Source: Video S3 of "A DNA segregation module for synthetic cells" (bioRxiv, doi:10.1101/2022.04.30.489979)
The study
No living cells are used. The authors build droplets from two populations of Y-shaped DNA motifs. Each population has its own self-complementary sticky ends, and a six-arm DNA motif links the two. The linker can be cut by an enzyme or, when it carries photocleavable groups, by light. Droplets are studied in bulk, in water-in-oil droplets and in giant unilamellar lipid vesicles (GUVs).

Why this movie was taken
It tests the light-cleavable system inside a GUV. A DNA droplet in a GUV was illuminated at 405 nm (30 s, 5 mW) and heated with a set temperature profile. Confocal time lapse; printed clock 0 to 120 min; scale bars 10 µm. Upper left: green population; upper right: blue population; lower left: fluorescence composite; lower right: brightfield, showing both DNA populations and the lipid membrane. The populations are labelled with ATTO-488 and ATTO-647N (presumably green and blue respectively). DNA droplets can also be present in the solution outside GUVs.

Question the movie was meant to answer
How does the distribution of the two DNA populations inside the vesicle behave over time after linker cleavage and heating?

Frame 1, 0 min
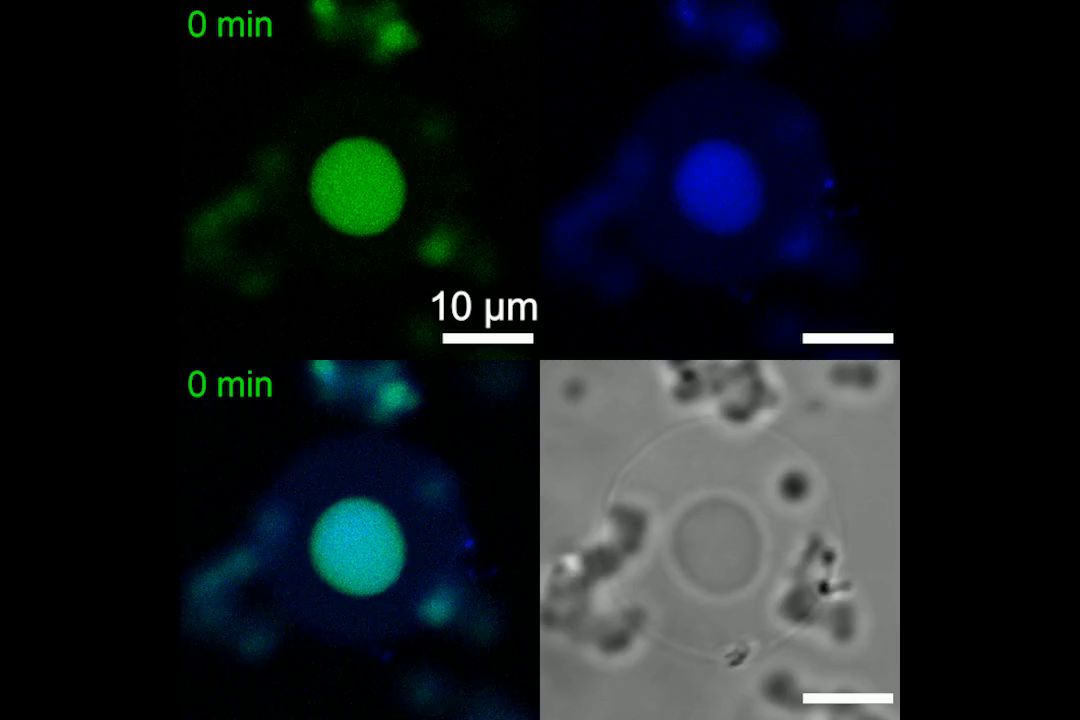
This is a cell-free mimic of a compartment holding a condensate: a DNA droplet inside a lipid vesicle about 25 µm across, whose membrane is a thin outline in brightfield. Two populations of Y-shaped motifs, labelled with ATTO-488 and ATTO-647N, each bind their own kind through self-complementary sticky ends. These bonds are weak enough to break and re-form when warm, so the network can flow like a liquid. The six-arm linker binds both populations and keeps them miscible. Cutting its photocleavable groups at 405 nm should remove that bridge, and heating should give the motifs the mobility to sort by sequence. The experiment asks whether they then demix inside the membrane.

At 0 min the populations are still mixed. Both labels fill one round droplet about 10 µm wide, without separate domains, as expected for a linked network rounded by surface tension. The frame cannot show whether linkers have already been cut, since sorting would lag behind cleavage. The slight ATTO-488 excess at the rim may be optical mismatch between channels. Faint ATTO-647N signal fills the lumen but not the surrounding solution, so the membrane probably retains some dissolved labelled DNA. Clumps around the vesicle carry both labels and are probably unencapsulated DNA droplets, mostly out of focus.

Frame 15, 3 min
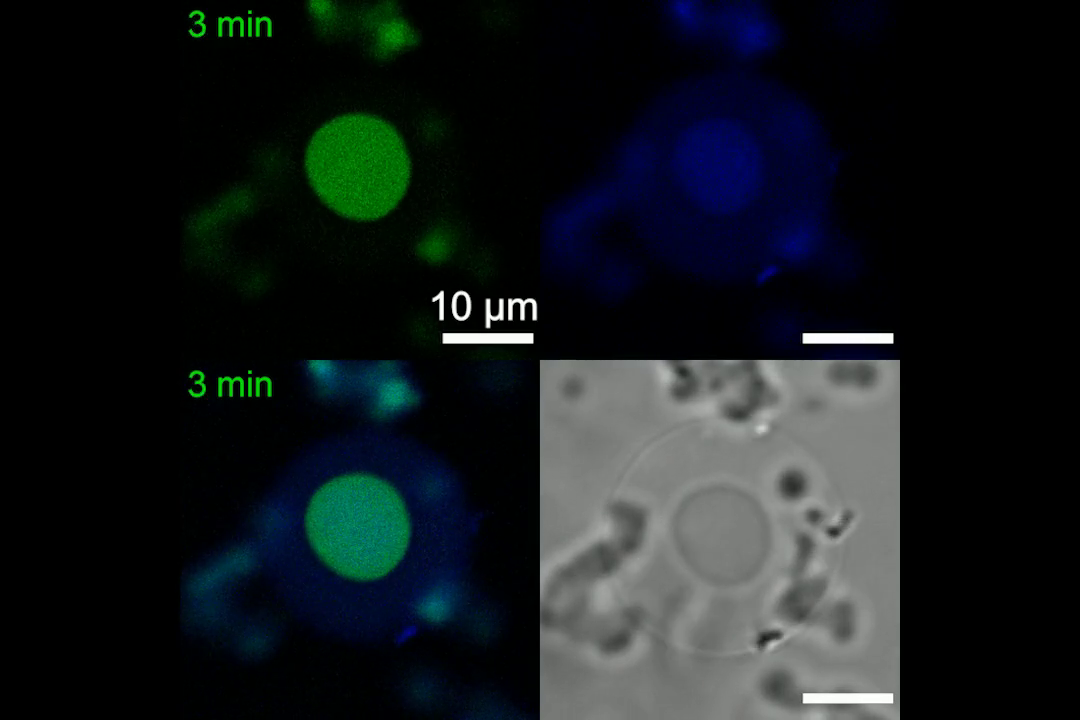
The droplet is loosening: it swells and releases part of the ATTO-647N population into the lumen, while still showing no separate domains. ATTO-647N signal in the droplet falls steadily from the first minute to about half by 3 min, as the lumen brightens slightly. The droplet also widens by about a tenth, so swelling alone would dilute both labels by roughly a quarter; the further ATTO-647N loss is release. The small lumen rise fits release into a vesicle more than ten times the droplet's volume. Bleaching alone would not brighten the lumen.

The ATTO-488 population stays condensed, since it dims by little more than the swelling predicts. The membrane outline keeps its size, and the droplet edge fades in brightfield, consistent with a swollen, less dense network. Its brief elongation and return toward round suggest a fluid network.

Probably, warming opens the ATTO-647N population's sticky ends first. Whether the linkers are already cut cannot be told, because neither the light pulse nor the linker state is displayed. The outside clumps keep most of their ATTO-647N, perhaps because they are still linked after less 405 nm light, though this is a guess.

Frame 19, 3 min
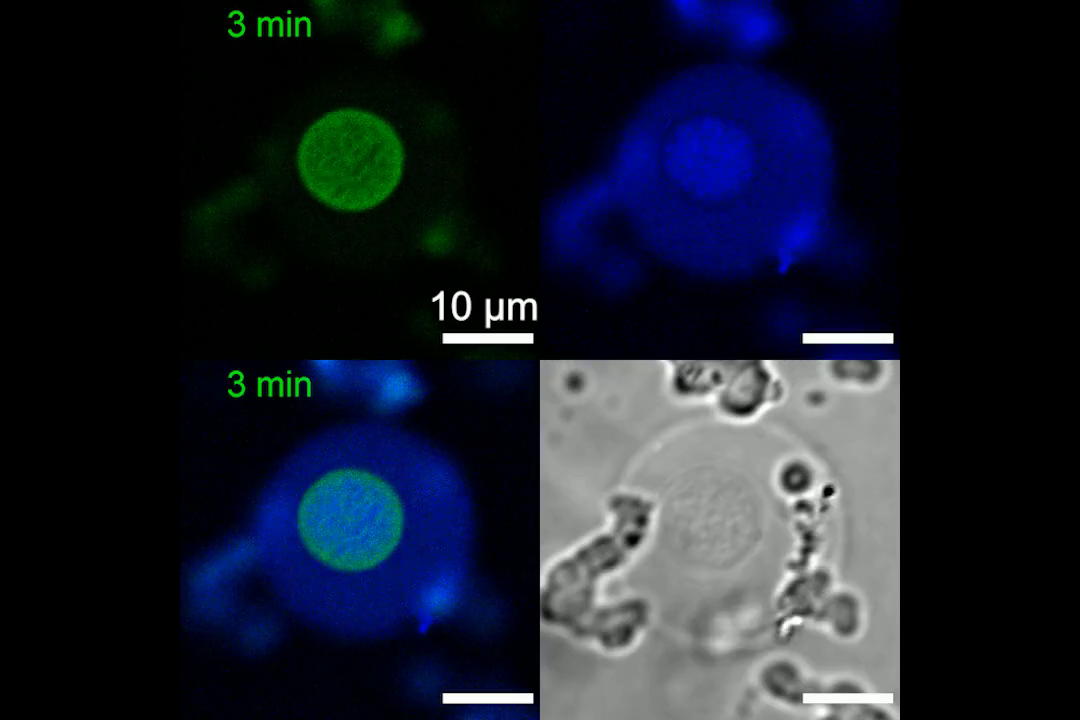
The droplet has begun to demix from within: the two DNA populations are sorting into many micrometre-scale or smaller domains. ATTO-488 signal, nearly uniform before, is now crossed by fine dark streaks with a brighter rim, ATTO-647N is mottled, and brightfield shows a newly granular interior. Domains appearing throughout at once suggest a mixture that has become unstable everywhere, as expected when linkers lose their bridging and each motif prefers its own kind. The droplet stays round and about as wide, so the network holds together while it reorganises.

The recording settings change here: ATTO-647N is more than twice as bright and ATTO-488 dimmer even in the outside clumps, so absolute levels cannot be compared. Relative to the lumen, though, the droplet holds less ATTO-647N than just before (about 1.5 times the lumen, from 2), so release continues. The switch may mark the 405 nm pulse or a heating step, but neither is displayed, and the light could have come earlier. ATTO-647N motifs remain dissolved in the lumen, with little outside, so the membrane still retains them.

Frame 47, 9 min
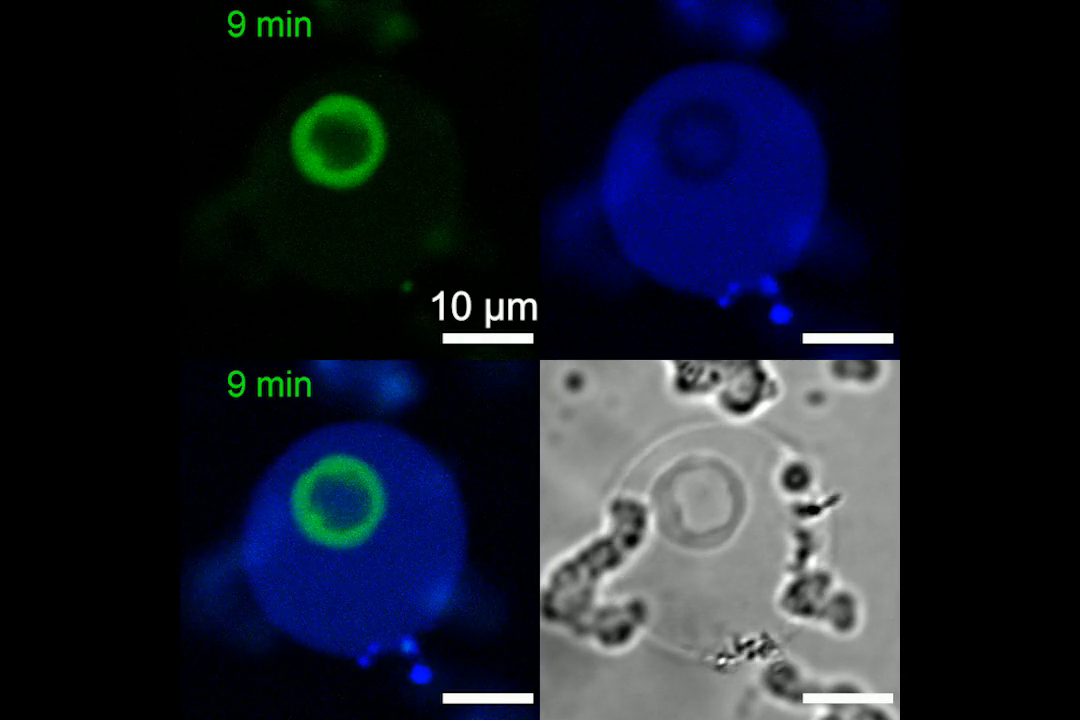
The demixing finishes, and the droplet turns into a hollow ATTO-488 capsule. By 4 to 5 min the fine domains had coarsened: ATTO-488 network collected at the rim with a few strands inside, while ATTO-647N filled the core and was depleted in that shell. By 6 to 7 min the core matches the lumen in ATTO-647N and most of its granularity in brightfield is gone, so those motifs have dissolved rather than stayed a condensed phase. They probably escape as small units through the porous or leaky shell. Weaker ATTO-647N sticky ends at this temperature would explain this, but the movie does not test it. The rim may become ATTO-488-rich first because ATTO-647N motifs leave most easily from the surface.

A faint ATTO-488 signal in the lumen about doubles between 3 and 9 min, so a small part of that population probably dissolves too. The droplet widens to about 12 µm by 6 min; then its remaining strands retract and the shell thickens and brightens as it shrinks to about 10.5 µm, consistent with surface tension squeezing fluid out of the cavity. The slightly dimmer core at 9 min could reflect a focus shift. The membrane still retains the released DNA.

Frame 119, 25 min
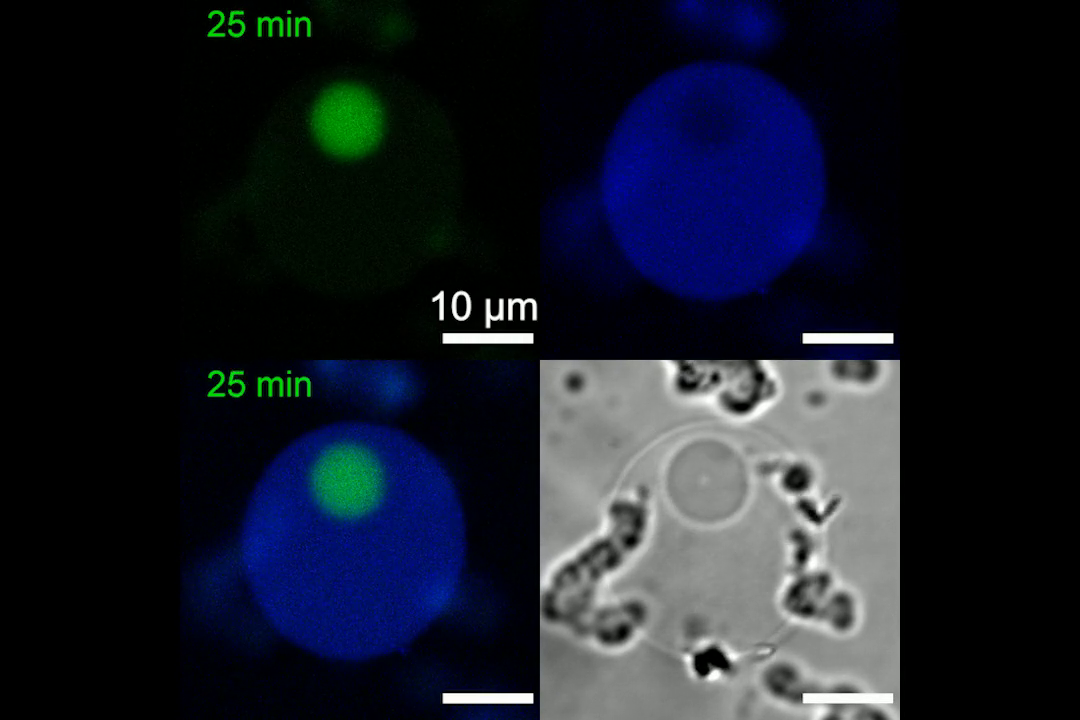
The hollow capsule was a transient state: the ATTO-488 network closes in on its fluid core and becomes a solid, round droplet. The cavity, about 7 µm wide at 9 min, shrinks steadily as the shell thickens inward. ATTO-488 looks uniform by 17 min, but brightfield shows a small cavity persisting at 20 to 22 min and only a central speck now, so the fluorescence section probably missed the last of it.

The droplet narrows from about 10.5 to roughly 9 µm in brightfield. A full droplet of that size holds about the volume of the earlier shell, so the network mostly rearranges rather than dissolves. Surface tension probably drives this, with core fluid and dissolved ATTO-647N motifs seeping out through the porous network; no opening is visible.

The populations are now largely separated: ATTO-488 stays condensed, while ATTO-647N fills the lumen and is depleted in the droplet. The membrane still holds that dissolved DNA, and the droplet wanders inside without visibly spreading on it.

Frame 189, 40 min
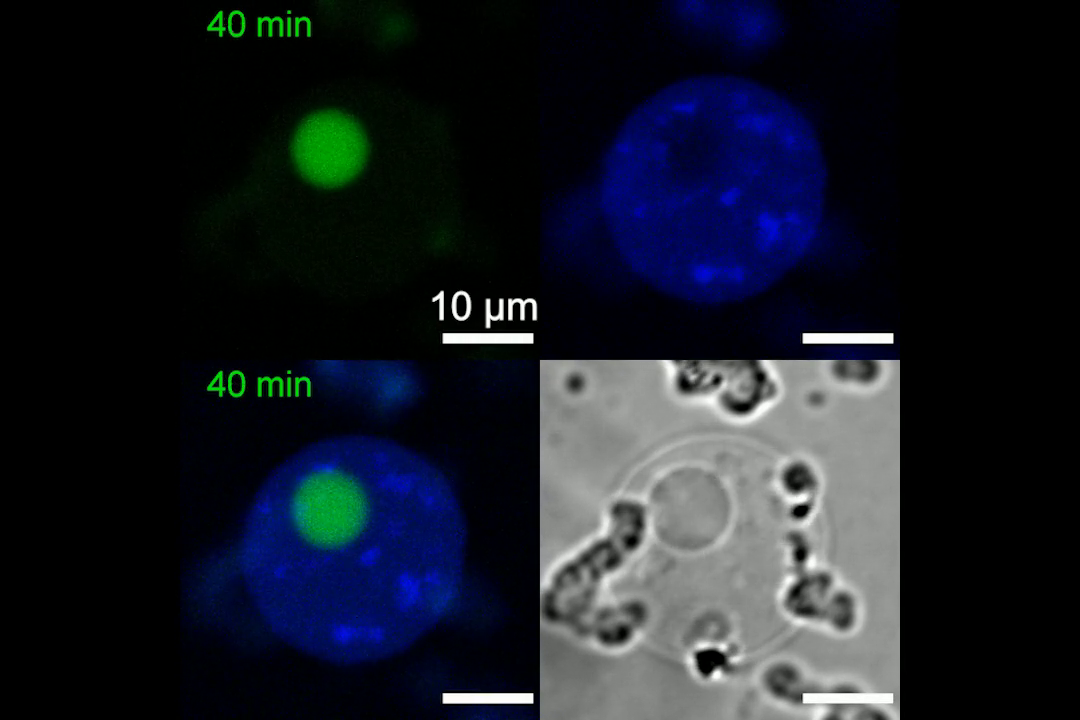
The dissolved ATTO-647N motifs condense again, now as their own phase, separate from the ATTO-488 droplet. The lumen stays smooth through 36 min, then fills with fine specks at 38 min. By 40 min these have gathered into fewer, brighter patches a few micrometres across, while the lumen between them dims. Brightfield also shows new faint granules.

Because the onset is abrupt and throughout the lumen, the temperature has probably dropped below the point where ATTO-647N sticky ends hold a network, so many small condensates form at once, then collide and cluster. Their irregular outlines suggest incomplete fusion, though movement during scanning could contribute.

The ATTO-488 droplet stays round at about 9 µm, its last cavity speck no longer visible from 27 min, and its interior remains depleted in ATTO-647N. One patch lies against its edge without visibly entering it. This is the expected result of cut linkers: each population now rebinds only its own kind.

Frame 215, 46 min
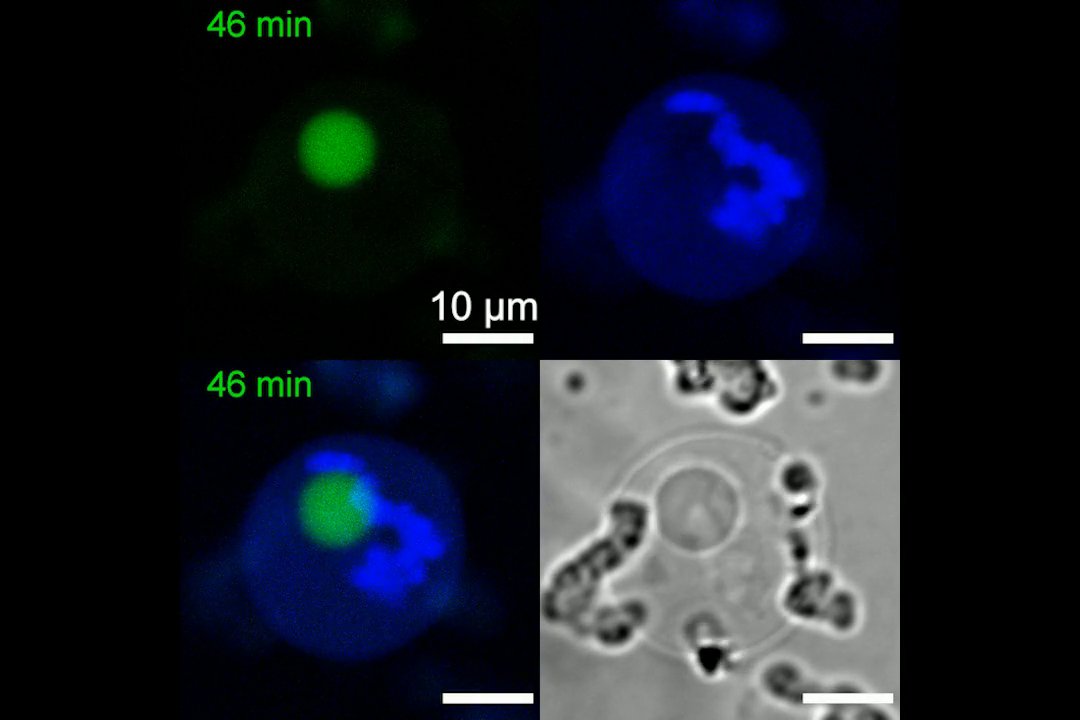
The ATTO-647N condensates keep growing and stick together into one branched cluster, drawing more dissolved motifs out of the lumen. The scattered patches gather into a few lumpy clusters by 42 min, and the largest ones join on one side of the vesicle by 43 min. By 46 min they form a chain of blobs more than 10 µm long, enclosing a gap, and an arm now links this chain to the patch near the membrane, which was still separate at 44 min. The lumen has dimmed. Some clusters may also have drifted into the optical section.

The cluster touches and joins quickly but rounds up slowly, unlike the smooth ATTO-488 droplet. The ATTO-647N sticky ends probably now hold long enough to make the network viscous or gel-like as cooling continues.

The linking arm runs along the ATTO-488 droplet, and the labels overlap at its edge. The droplet remains round, about 9 µm wide and uniform in ATTO-488, so contact, or condensates lying above or below it, is likelier than remixing. The membrane keeps its outline and both phases stay inside.

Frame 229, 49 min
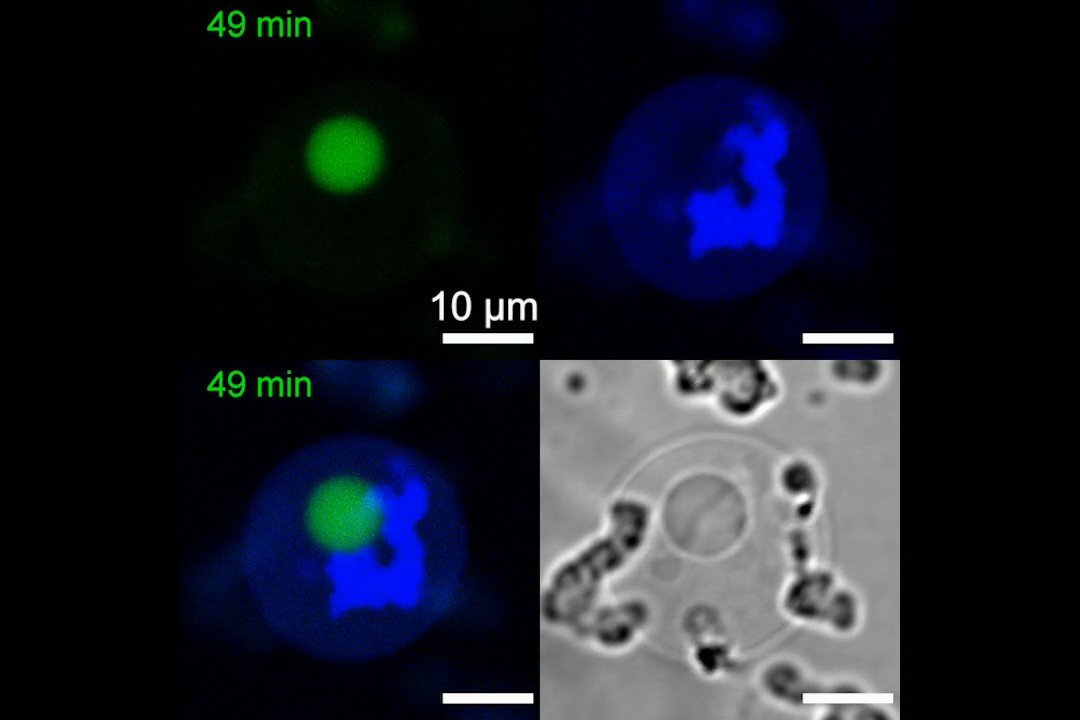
The ATTO-647N condensates are consolidating into one thicker aggregate that drifts and turns inside the vesicle. The arm to the patch near the membrane, already formed at 46 min, thickens by 48 min, so that contact has become a lasting joint. By 49 min the cluster has moved inward, and its lower part is a broad, bright mass with the gap now open to one side. Some of this reshaping may be rotation through the optical section. Its corners and notches persist for minutes, supporting a network that sticks on contact but relaxes slowly.

A small condensate visible from 47 min drifts toward the cluster without clearly joining it. At 49 min its fluorescence is faint, but a round body remains in brightfield at that spot, so it has probably left the focal section rather than dissolved.

The cluster now borders the ATTO-488 droplet on two sides, yet the droplet stays round, about 9 µm wide and uniform. Adhesion therefore seems too weak to deform it, and the label overlap still fits condensate lying partly above or below.

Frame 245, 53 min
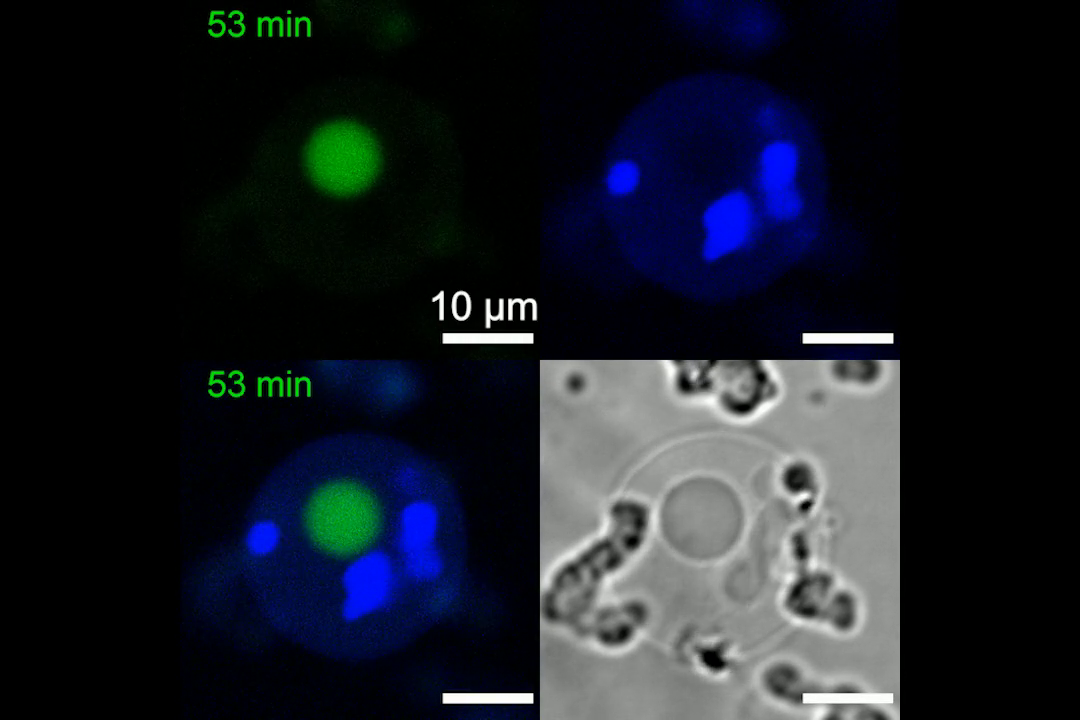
The ATTO-647N aggregate turns and tilts inside the vesicle while its pieces slowly smooth, so it now crosses the optical section as two separate bodies. The bridge between them fades from about 51 min instead of visibly pinching. Brightfield still shows a faint curved outline running between them, so they are probably joined above or below the section, though a real break cannot be excluded. The lobes look somewhat rounder than the ragged mass at 49 min, hinting that the network still relaxes slowly.

A compact condensate about 3 µm wide, probably the one that faded at 49 min, comes back into focus. It passes the edge of the ATTO-488 droplet at 52 min and reaches the membrane by 53 min. It therefore did not stick lastingly to the droplet.

The cluster's overlap with the droplet is gone, along with the faint line that crossed the droplet in brightfield. This supports condensate lying above or below it rather than remixing. The ATTO-488 droplet stays round and unmixed.

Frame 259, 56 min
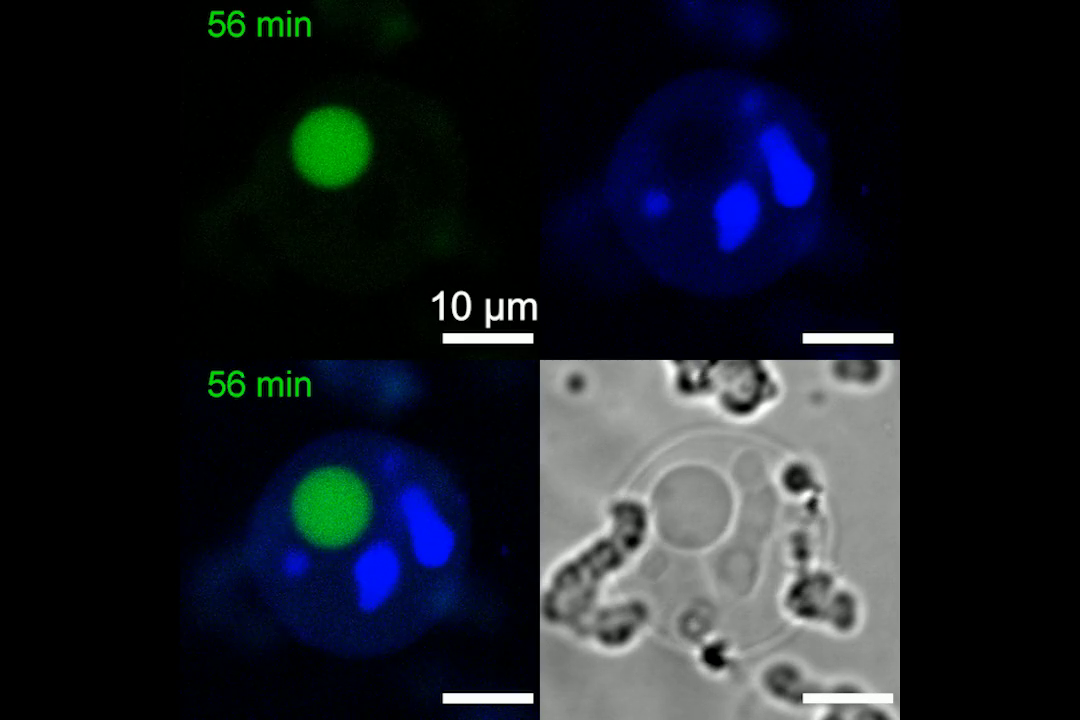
The ATTO-647N aggregate slowly rounds its joints while it keeps turning, so its network still relaxes, only far more slowly than it sticks. The two blobs of the outer lobe, notched at 53 min, form a waisted body by 54 min and a nearly smooth rod by 56 min. Some of this is probably tilt, because the lower blob sharpens into focus early on. The inner lobe also loses corners but keeps a tapered tail.

Brightfield now shows a continuous outline from the faint patch near the membrane down to the inner lobe, through a stretch with little in-focus fluorescence. This strengthens the reading that the pieces are joined outside the optical section.

The small condensate leaves the membrane by 54 min and drifts in and out of focus, so its contact there was not lasting adhesion. The ATTO-488 droplet drifts toward the membrane, still about 9 µm wide, round and depleted in ATTO-647N: the populations stay unmixed.

